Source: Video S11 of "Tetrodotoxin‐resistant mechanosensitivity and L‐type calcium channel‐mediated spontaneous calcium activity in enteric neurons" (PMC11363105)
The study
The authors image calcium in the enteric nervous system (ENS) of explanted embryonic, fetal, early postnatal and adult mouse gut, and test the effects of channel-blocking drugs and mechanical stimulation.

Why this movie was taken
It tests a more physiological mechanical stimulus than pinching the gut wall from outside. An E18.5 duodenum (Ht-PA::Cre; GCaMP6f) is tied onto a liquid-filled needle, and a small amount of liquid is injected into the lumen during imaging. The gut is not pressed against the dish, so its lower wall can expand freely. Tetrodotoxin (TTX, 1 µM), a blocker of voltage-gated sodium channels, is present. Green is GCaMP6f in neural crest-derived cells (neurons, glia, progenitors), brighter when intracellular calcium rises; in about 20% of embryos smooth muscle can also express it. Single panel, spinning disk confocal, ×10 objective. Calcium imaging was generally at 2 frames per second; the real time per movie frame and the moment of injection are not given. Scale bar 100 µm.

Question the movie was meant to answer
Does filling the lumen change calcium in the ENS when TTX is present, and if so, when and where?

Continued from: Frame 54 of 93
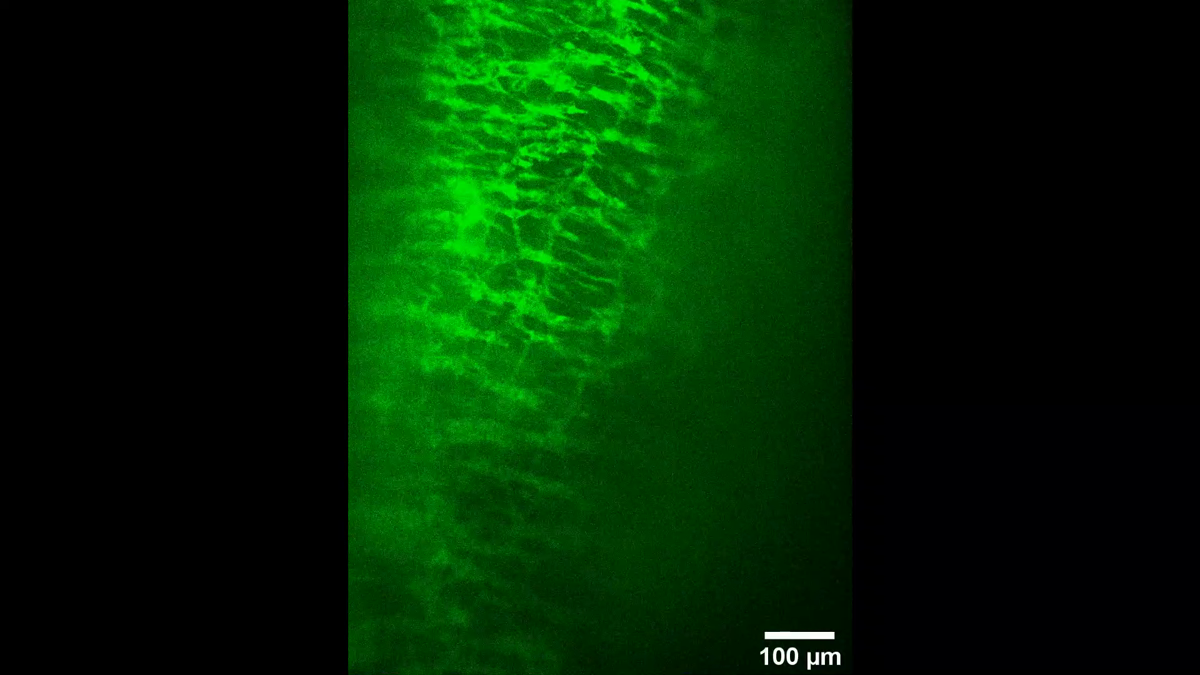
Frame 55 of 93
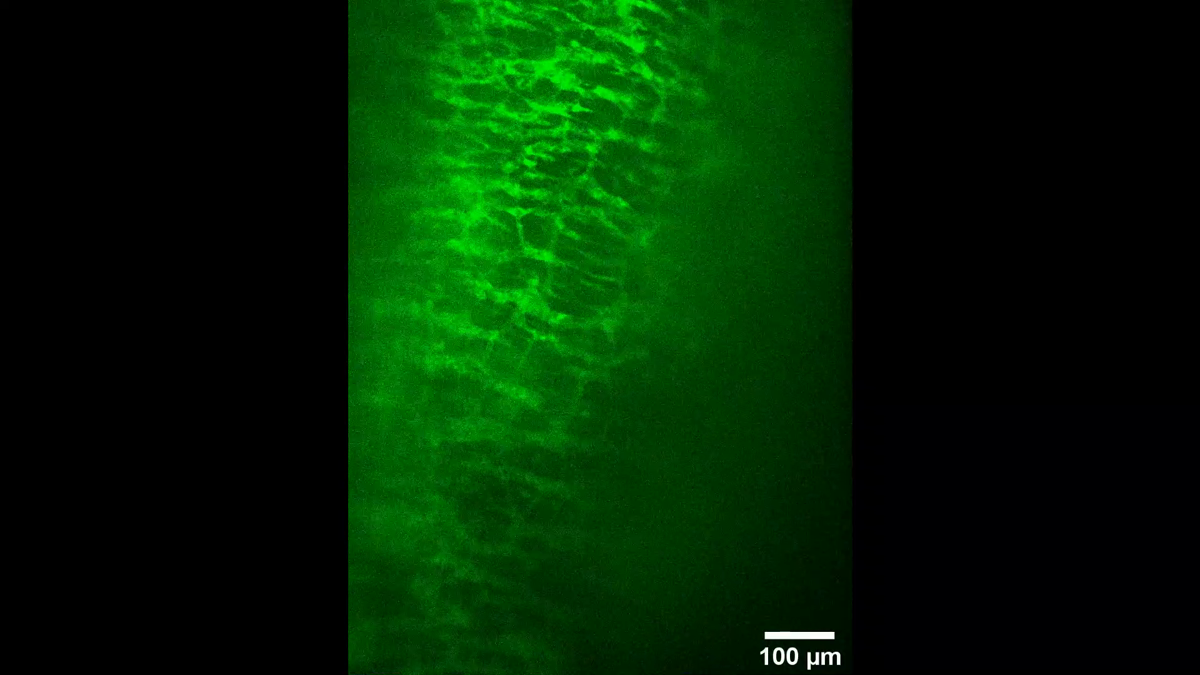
The former core has cleared enough calcium to return to range, and it resolves into separate ganglionic bars with dark gaps, spaced like those around them. Its intense signal therefore came at least largely from overlapping plexus, probably ganglia with high peaks or dense cell packing. A uniform muscle sheet is now unlikely as its main source, although a fainter muscle contribution beneath cannot be excluded.

Elsewhere the decline is uneven: GCaMP6f eases in the bars along the inner flank and around the neighbouring ovals, while a few thick ganglia at the upper end still sit near the display ceiling, making theirs the longest-lasting signal. This probably reflects different calcium loads and clearance rates, with the indicator's own lag.

The same polygon of strands keeps its shape and place, so the wall is not being newly stretched. Thin strands at the lower border and in the dim plexus look sharper without ganglia brightening there, which suggests less haze or a slight focus shift, not late recruitment.

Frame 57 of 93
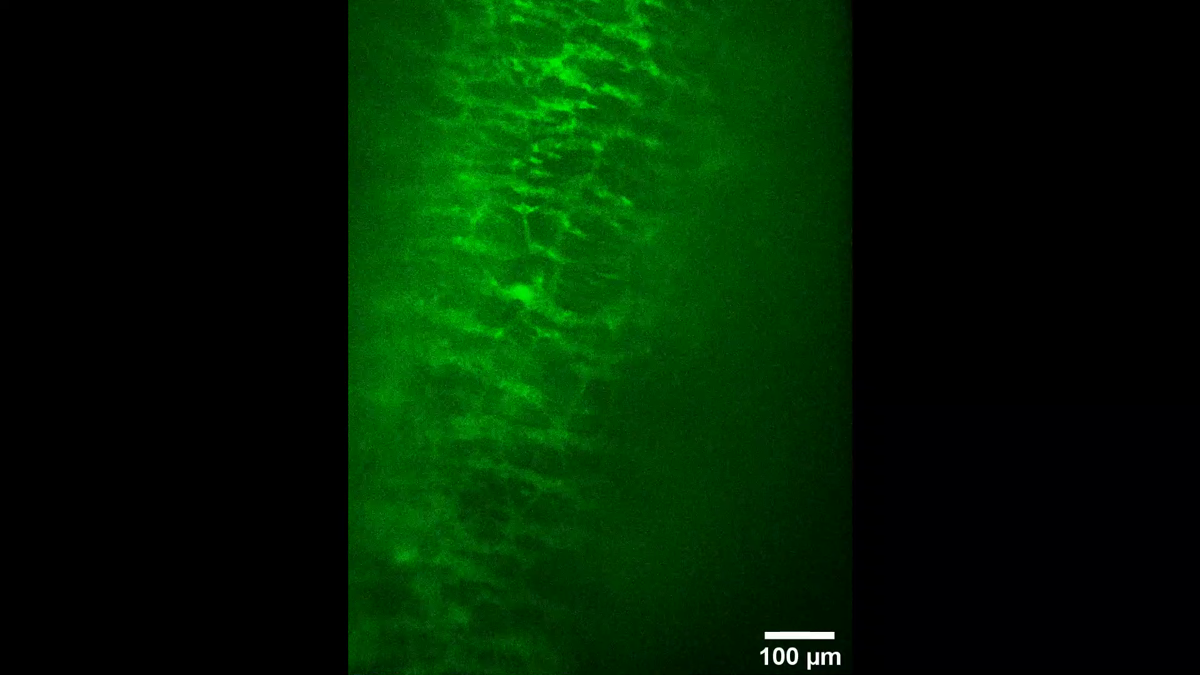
Most of the activated plexus keeps clearing calcium, but a few small groups of cells now rise against that trend, so the response is no longer a single, uniform decay. GCaMP6f falls clearly in the upper ganglia and along both flanks, leaving thinner bars and darker ovals. In one ganglion at a strand junction, below the conspicuous polygon, the signal first drops with its neighbours and then rebounds as a compact bright spot. Another focus appears in the lower plexus and is still there one frame later; it lies about 50 µm from the focus that flashed at frame 52, so a different cell or cluster is active.

The surrounding mesh stays recognisable with little displacement, so refocusing alone poorly explains such local gains. These foci are probably individual cells or small clusters firing local TTX-resistant transients, through calcium channels, store release or delayed ATP signalling to glia; neuron and glia cannot be told apart here. They are isolated, so they do not show a wave leaving the activated region, and whether filling provoked them or they arose independently is open. The lower plexus thus responds, if at all, through scattered single foci rather than as a region.

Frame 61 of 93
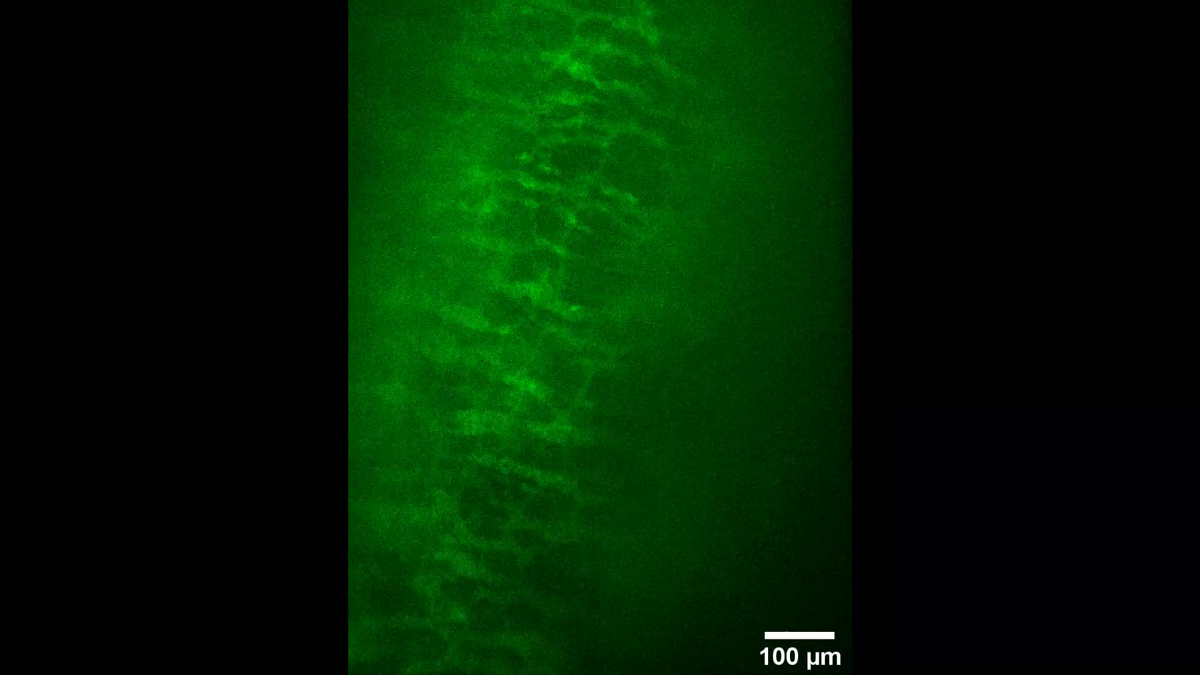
Much of the enteric plexus is now close to its resting calcium level: across the upper plexus GCaMP6f has fallen back to about its brightness before filling. The ganglia at the very upper end are the exception, falling steadily but still clearly brighter than the lower plexus. Clearance has thus nearly caught up with the stretch-evoked load everywhere except where the response lasted longest. The upper mesh also softens while the lower mesh sharpens, so a slight tilt or depth change probably exaggerates the loss, especially in the thin polygon strand, which is now barely visible.

The two late foci prove to be brief. The one in the lower plexus is gone within about two frames, and the compact spot at the strand junction shrinks over the next few, returning to the level of its ganglion. Neighbouring ganglia do not light up in sequence, so these look like local transients in single cells or small clusters rather than the start of a second wave. A tiny spot roughly 80 µm from that ganglion, toward the gut margin, brightens in the last two frames, perhaps another such transient. Whether stretch provoked these events or they are independent activity remains open.

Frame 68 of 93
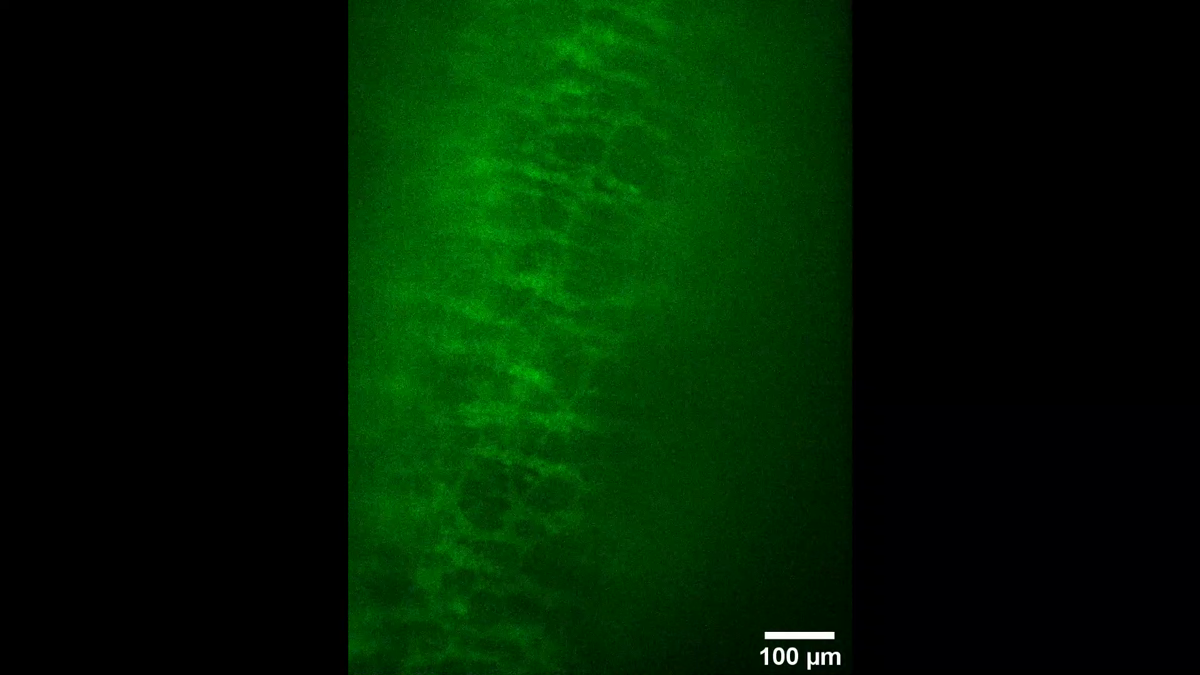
The enteric plexus settles to roughly its resting calcium level. GCaMP6f in the uppermost ganglia, which stayed high longest, falls until they match or drop below the brightest ganglion farther down the plexus, and no second regional rise follows. Clearance has probably removed nearly all of the stretch-evoked load. A small focus change contributes to the fading, because ganglia soften while outlines of ovals in both the upper and lower mesh become clearer.

The tiny spot marginal to the strand-junction ganglion stays bright for about one more frame, then dims and is gone within a few. Another small focus, at the marginal end of a bar below the upper ovals, peaks around frames 63–64 and fades, and a third, weaker one flickers for a single frame at 65. All are probably transients in single cells or small clusters, and none recruits its neighbours, so local TTX-resistant activity persists without spreading.

The mesh slides steadily along the gut by about 13 µm over the interval, without a bulge or a calcium rise. Slow drift or relaxation of the wall therefore seems too weak or too gradual to retrigger the response.

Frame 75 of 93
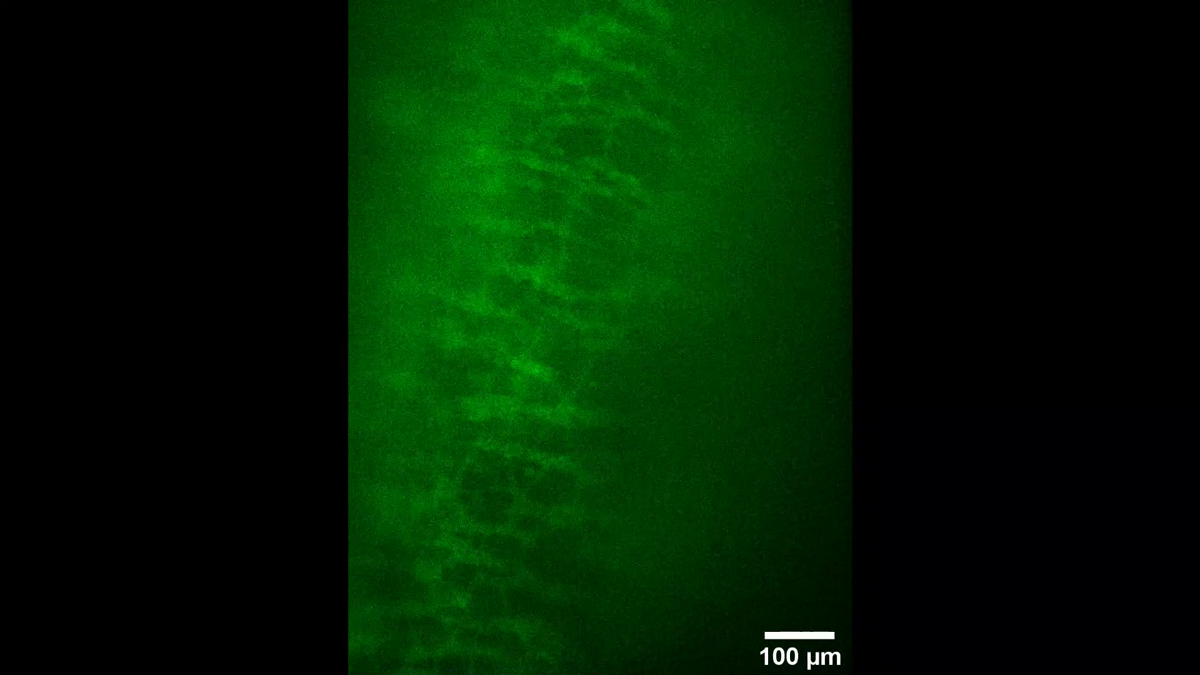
The enteric plexus stays near its resting calcium level, with no second regional rise and no local transient that stands clear of frame-to-frame flicker. GCaMP6f in the ganglia that responded most strongly softens a little further, but their outlines blur and sharpen again along the way, so small focus changes explain this at least as well as a last remnant of calcium clearance. The most conspicuous ganglion is now not the one at the strand junction but a compact one more than 100 µm farther down the plexus, at a nearly steady level. Its steadiness suggests dense cell packing or a high resting signal rather than renewed activity.

The mesh drifts another 10 µm or so along the gut while the ovals keep their shape, with no sign of a coordinated contraction. This again fits slow drift or relaxation that does not retrigger the cells. The isolated foci seen earlier do not recur here, so any local TTX-resistant activity is sparse. If the lumen is still partly filled, the quiet would favour a response to rapid stretch over one to sustained distension, but its volume cannot be seen.

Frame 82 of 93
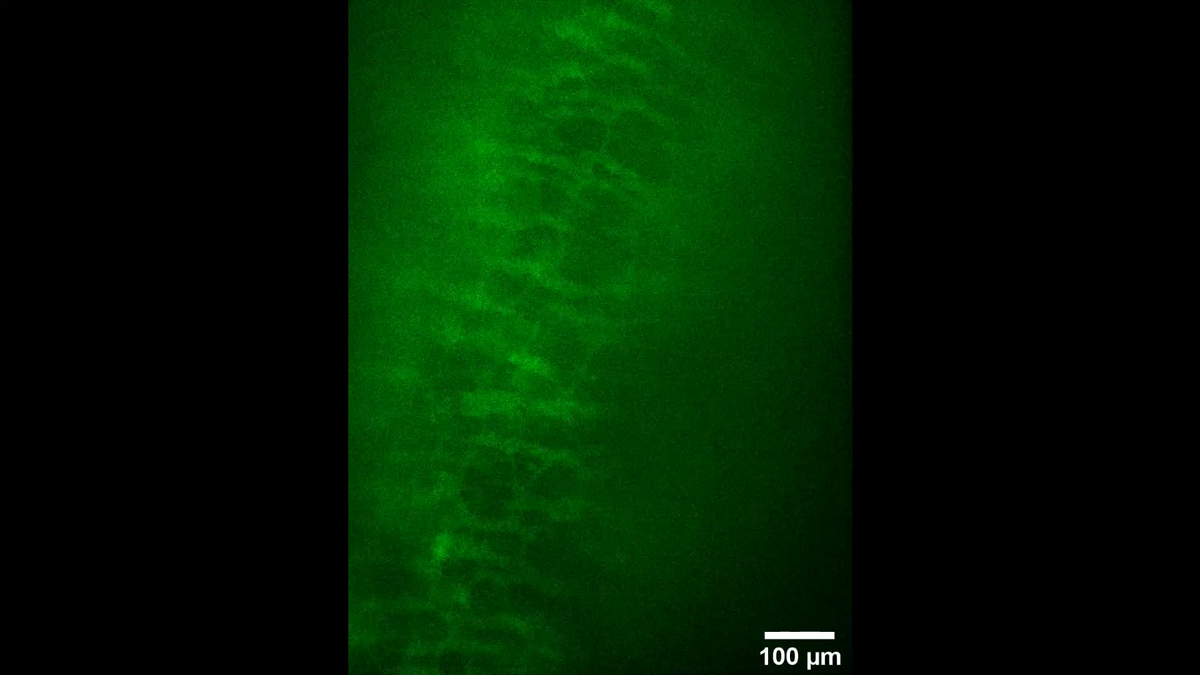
A small group of enteric cells in the lower plexus raises its calcium again while the rest of the network stays near rest. Its GCaMP6f signal is unremarkable for most of the interval, becomes visible one frame before the end, then climbs to a compact spot that outshines the ganglia around it. The adjoining circumferential bar also brightens slightly, perhaps because nearby cells or processes join in.

Focus alone is a poor explanation, since neighbouring strands and ovals show no comparable gain. This is probably a TTX-resistant transient in one or a few cells, driven by calcium channels, store release or ATP signalling; neuron and glia cannot be told apart. It comes long after the bulge and without new distension, which points to spontaneous activity. However, in an E18.5 duodenum of the same study recorded in TTX without mechanical stimulation, such transients had almost disappeared after about two and a half minutes on the recording's clock. A late after-effect of filling therefore stays a real alternative.

The strongly activated upper ganglia stay at their low level as the wall drifts by about 10 µm, so local activity has returned without a second regional response.

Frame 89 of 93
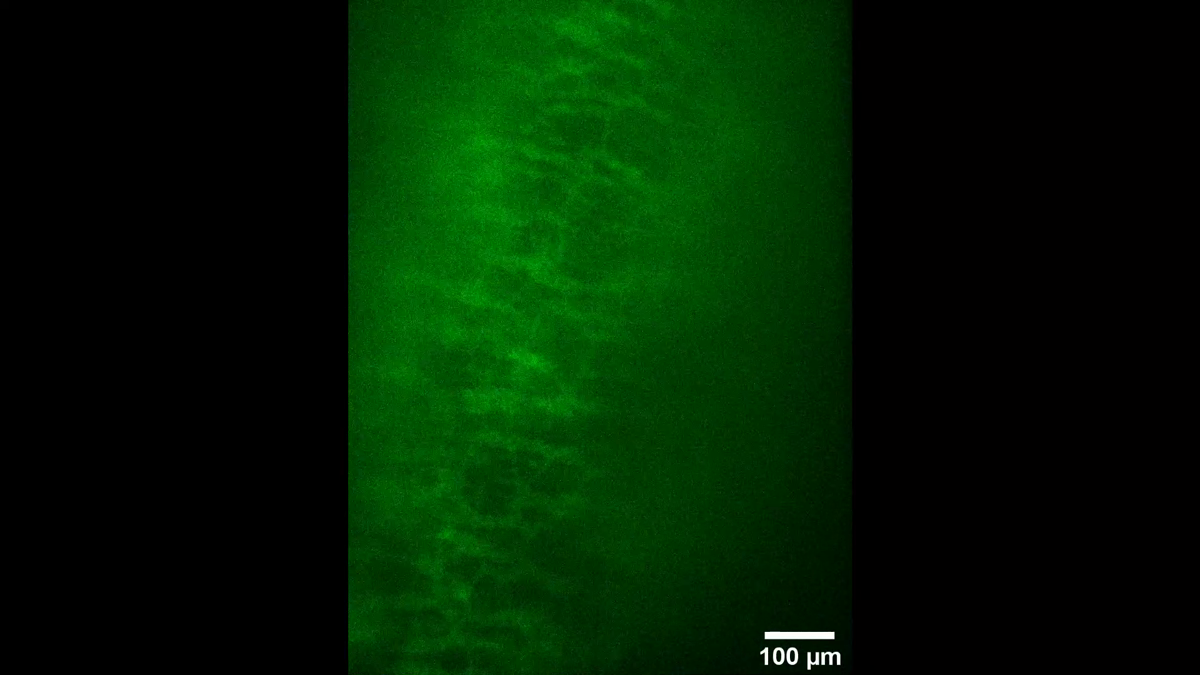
Enteric cells in the lower plexus fire in brief, separate bouts while the rest of the network stays near rest. GCaMP6f in the small group that lit up at frame 82 loses about half its rise one frame later. A tighter, brighter spot then appears at frame 84, roughly 20 µm away, stays bright through frame 86 and fades over the last few frames. The adjacent ovals barely move, so this is probably a second cell in the same ganglion rather than the first one displaced, although another part of the same cell is possible. The new spot lies within about 10 µm of the focus that flashed at frame 52, during the main response, so the same cell or cluster may have fired twice.

Two transients so close together could reflect local coupling, such as ATP or another transmitter released without TTX-sensitive spikes, or simply coincidence between independently active cells. The adjoining bar dims again and no neighbouring ganglion follows, so activity stays confined to this cluster.

The upper ganglia that responded to filling show no matching rise and the wall does not bulge, which argues against a renewed stretch response. It cannot separate spontaneous TTX-resistant activity from a late after-effect of filling.

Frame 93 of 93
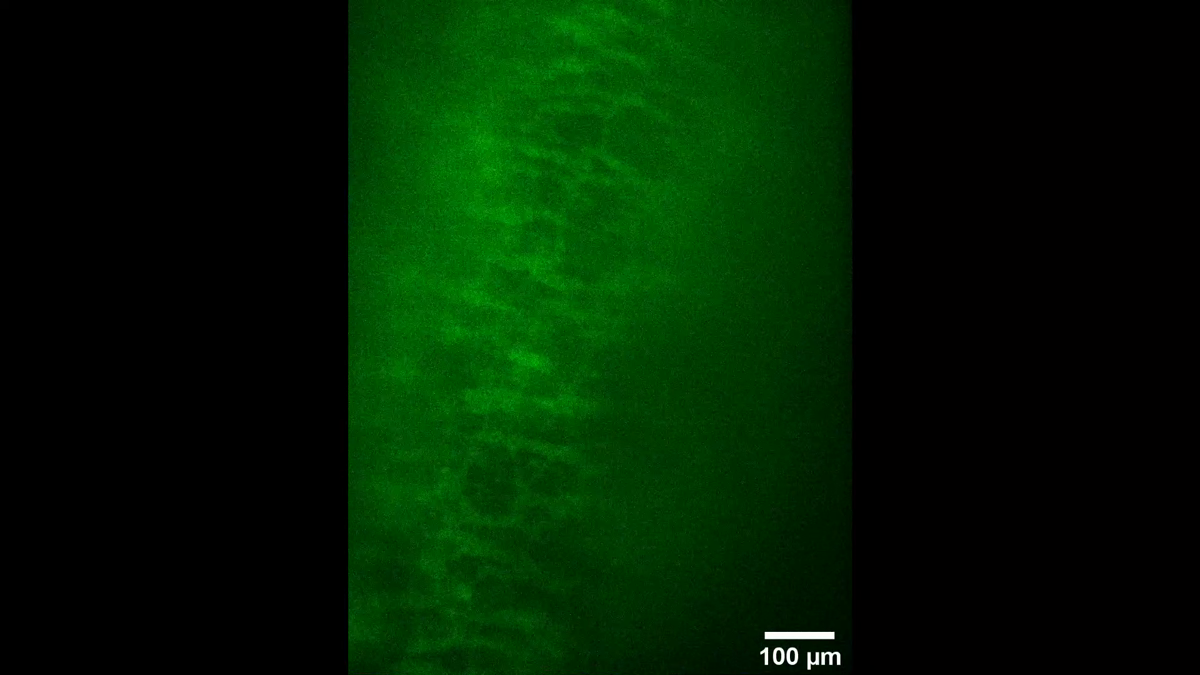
The enteric plexus ends the movie at rest: no ganglion shows a GCaMP6f rise beyond flicker, and the compact ganglion well below the strand junction stays the most conspicuous at a steady level. The lower cluster that fired around frames 81–88 is back at its earlier level; the faint spot still visible in the lower plexus is a separate, steady one roughly 90 µm away. Outlines of the upper ovals sharpen and soften with hardly any displacement, so small focus changes explain the remaining differences.

Taken together, filling the lumen in TTX was followed at once by one large calcium rise, regional rather than network-wide, which decayed over roughly ten to fifteen movie frames, longer in the uppermost ganglia, and did not return. This fits stretch-triggered calcium entry or release that does not need TTX-sensitive spikes, although the channel and the cell types remain unidentified. The lower plexus showed only sparse, local transients, either spontaneous or late effects of filling. Without a second injection, the movie cannot tell whether the cells adapted to sustained stretch or the stretch itself relaxed.

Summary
Enteric neurons and glia, gathered in ganglia between the gut's muscle layers, sense wall deformation and normally relay it by spikes to motor circuits. TTX should silence most spikes here, leaving local routes for raising calcium. Times are movie frames, because real intervals are not given. The title card reads E11.5, but the circumferential bands match the stated E18.5: ganglia take this orientation at E14.5–E16.5 in mouse midgut (PMC8206791).

In frames 44–46, the only baseline, the plexus rests at modest, even GCaMP6f. At frame 47 the wall bulges abruptly, almost certainly the injection, and some marginal ganglia are already brighter. By frames 48–49 calcium is high across most of the upper plexus, off-scale in places, while the lower plexus stays dim. Decline starts around frame 50. By frames 54–55 the saturated core resolves into ganglionic bars and gaps, so plexus, not a uniform muscle sheet, supplied most of the signal. Most of the plexus nears rest around frame 60, the uppermost ganglia by about 68–73. Brief, isolated transients occur around frames 52–65 and 81–88, without recruiting neighbouring ganglia. The plexus ends quiet at frame 93.

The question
Yes: filling the lumen is followed at once by a large calcium rise despite TTX. It begins at frame 47 with the bulge, is unmistakable at frames 48–49, and decays over roughly 10–15 frames. It occupies the upper plexus in view, with little response below a fairly abrupt border. Frames 44, 49, 54 and 68 show rest, peak, decline and recovery.

The movie answers whether and when clearly, but where only partly, because movement, focus and saturation blur local amplitudes. One injection in one gut, without a no-injection or no-TTX comparison, cannot show reproducibility, TTX's effect, the channel or the responding cell types. In the same study's pinched E18.5 gut, calcium also rises in TTX, nicardipine, 2-APB or gadolinium, so no single one of those targets is an obvious explanation. In adult mouse colon, by contrast, gadolinium reduced the calcium rise to distension (PMC9991307).

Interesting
First, the response stops near a border that moves with the tissue (frames 48–51). The lower end also kept its bands in focus while the upper wall bulged away at frame 47, so strain may have been locally higher above, or cells there more sensitive. I am fairly confident of the border, not its cause. Mapping strain with wall markers during graded injections, with volumetric imaging, would test this.

Second, small clusters fire outside the main response: one in the lower plexus at frame 52, others at 56–65, and two about 20 µm apart at frames 81–88, the second within about 10 µm of the frame 52 site. They could be spontaneous TTX-resistant activity or delayed signalling such as ATP; in unstimulated E18.5 duodenum from the same study, such events nearly vanish in TTX. The events are clear; their origin is uncertain. Longer pre-injection recordings, calcium-channel or purinergic blockers, and separate neuronal and glial reporters would help.

Third, ganglionic bands in the lower half are spaced about 64 µm apart after filling against about 54 µm before, and stay so while calcium recovers. If the wall stayed partly stretched, recovery would suggest adaptation, as in mouse myenteric neurons that spike during dynamic but not sustained deformation (PMC3388088). Confidence is low, because a different area or depth may be in view. Holding known pressures while tracking the same ganglia, then injecting again, would separate adaptation from relaxation.

